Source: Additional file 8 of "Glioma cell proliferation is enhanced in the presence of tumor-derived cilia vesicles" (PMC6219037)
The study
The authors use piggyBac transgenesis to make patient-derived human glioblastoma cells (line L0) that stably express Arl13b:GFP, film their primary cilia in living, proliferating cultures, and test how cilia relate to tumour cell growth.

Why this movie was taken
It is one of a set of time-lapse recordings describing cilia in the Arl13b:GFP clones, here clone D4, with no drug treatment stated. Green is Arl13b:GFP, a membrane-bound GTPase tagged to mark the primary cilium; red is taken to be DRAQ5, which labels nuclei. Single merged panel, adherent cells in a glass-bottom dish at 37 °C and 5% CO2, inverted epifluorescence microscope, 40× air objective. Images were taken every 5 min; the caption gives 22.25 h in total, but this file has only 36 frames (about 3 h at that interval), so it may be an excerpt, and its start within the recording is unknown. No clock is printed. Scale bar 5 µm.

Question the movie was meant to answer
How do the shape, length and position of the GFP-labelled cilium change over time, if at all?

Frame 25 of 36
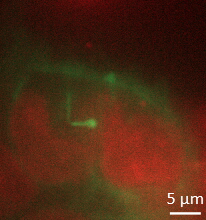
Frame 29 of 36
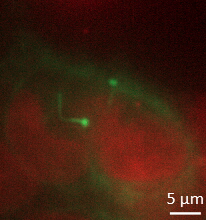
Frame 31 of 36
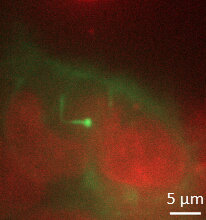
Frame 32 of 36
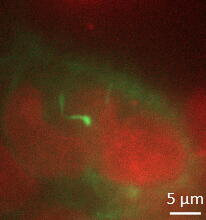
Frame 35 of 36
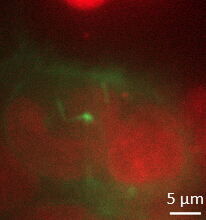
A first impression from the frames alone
The second cilium releases its Arl13b-rich tip as a vesicle about 1 µm wide and keeps its shaft. Seen: a compact GFP spot sits at the end of a faint process through frame 29. In frame 30 it is gone and a spot of matching size lies well outside the cell, and in frame 31 that spot is absent too. The shaft remains to the end, with no obvious new bulb. Inference: the tip was cut off. Established knowledge: distal-tip excision and ciliary vesicle release are known in other work, including this cell line. What stands out is the size of the released body, the loss in a single step, and the survival of the shaft for about 30 min. The cut itself was not imaged, and nuclear signal is also dimmer in frames 29-30, so a focus change may coincide.

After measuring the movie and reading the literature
A cilium sheds its tip as a bubble
One cilium on a brain tumour cell loses the bright bulb at its tip between two frames and keeps its shaft, while a matching bright particle appears once, about 8 µm away outside the cell; the authors' own caption for this movie already describes this event.

The tests that would settle this cannot be run on this file. The cut falls between two frames, there is one focal plane, and nothing marks the membrane, axoneme or actin. What follows rests on one event, in one of the two cilia in the movie.

A second, fainter cilium lies at the upper edge of the cell, and in frames 25 to 29 its outer end carries a compact Arl13b:GFP bulb. In frame 30 the bulb is gone and one round spot sits outside the cell, about 8 µm away; in frame 31 that spot is gone too. Bulb and spot have similar widths (about 1.1 µm with blur) and integrated signals that differ by 8%. That agreement is supportive only, because the bulb's own signal varied about twofold earlier. The stronger evidence is rarity: the outside spot scores 37.8, and no other outside peak in 35 frames exceeds 3.8. The shaft is traced in all seven later frames. Frame 34 has a small bright end, so only a bulb of the former size is absent.

Frames 29 and 30 are dimmer in both colours, as the first reader noted. But frame 29 is as dim as frame 30 and its bulb is sharp and attached, and the neighbouring cilium's bulb hardly changes. Brightness or focus does not explain the loss.

Among five other movies, four show a bright tip part separating from a shaft: clearly in files 6, 9 and 12, and in file 11 with the part staying near the cell. In file 4 I could not assign a cut. The authors chose these movies to show release, so this is not a rate. Shaft survival is not universal: in file 11 the shaft shortens and fades.

I put tip excision at about 95% for this cilium. Its cause and mechanism are untested here. The paper's Ki67 and F-actin images come from other, fixed cells.

The paper states this result. The caption of this file says a cilium comes into view in the upper centre and releases a vesicle from its tip that floats upward. Fig. 3 shows shafts remaining after tip loss, and Fig. 4i plots the share of live cilia that budded, about 2% for this clone. Tip fission is also known in mouse fibroblasts. The size, speed and shaft survival offered as new do not stand out: the paper reports vesicles of 1-2 µm, and the frame interval only bounds the speed. The observation is real, and it is the authors' own.

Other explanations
1. Focus change hides a still-attached tip, and the outside spot is unrelated debris; about 3%. FOR: widefield, frames 29-30 dimmer. AGAINST: frame 29 is as dim and the tip is sharp; the shaft and the other bulb stay visible; 0 of the other 35 frames has a comparable outside spot. Needed test: a z-stack, which does not exist.
2. A separate particle resting on the tip; about 1-2%. FOR: the bulb is intermittent before frame 20. AGAINST: it stays at the shaft's outer end as the spot shifts over about 18 px in frames 24-29.
3. Resorption of the bulb into the shaft; below 1%. FOR: shaft amplitude rises from 15.6 in frame 29 to 17-21 in frames 30-33; relative to cytoplasm it goes from 0.36 to 0.39, 0.33, 0.33, 0.31, so no sustained rise. AGAINST: the matching outside spot.
4. Splice or display artefact; below 1%. No duplicate frames, other objects continuous.

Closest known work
PMC6219037 (the source, opened in passages plus figures): same event, same movie, same interpretation. Left over: the flux match, the 8 µm distance and the 30 min shaft survival for this one cell, which are measurements and not a new finding.
PMC8789910 (opened in passages): in NIH3T3 cells made to synthesise ciliary PIP2, swellings form and a vesicle leaves the distal tip, leaving a shortened cilium; needs actin. Same form; differs in cell type and in being induced.
PMC9438925 (review, opened in passages): lists Phua 2017, Nager 2017 and the source for ciliary vesicle release, and gives 350-500 nm for ciliary ectosomes. The body here looks larger, but its width includes blur and the source already reports large vesicles. Phua and Nager themselves were not opened.

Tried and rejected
Focus or exposure change as the cause of the loss (frame 29 is equally dim with the tip attached). Arrival of the outside spot from elsewhere (no outside candidate above 3.8 in any other frame), though arrival within one 5 min gap cannot be excluded. Spliced frames (none). Transfer of the bulb's signal into the shaft (no sustained rise relative to cytoplasm). Steady growth of the bulb before release: band-pass contrast rises from 25 to 48 over frames 25-29 but integrated signal does not (5387, 5295, 3400, 4828, 4025), so loading is not shown. Whole-field drift: the phase correlation gave near-zero shifts, but it may have locked to fixed structure, so I do not rely on it. Size as remarkable: the shaft itself measures about 0.6 µm, wider than a cilium usually is, so 1.1 µm is an upper estimate.

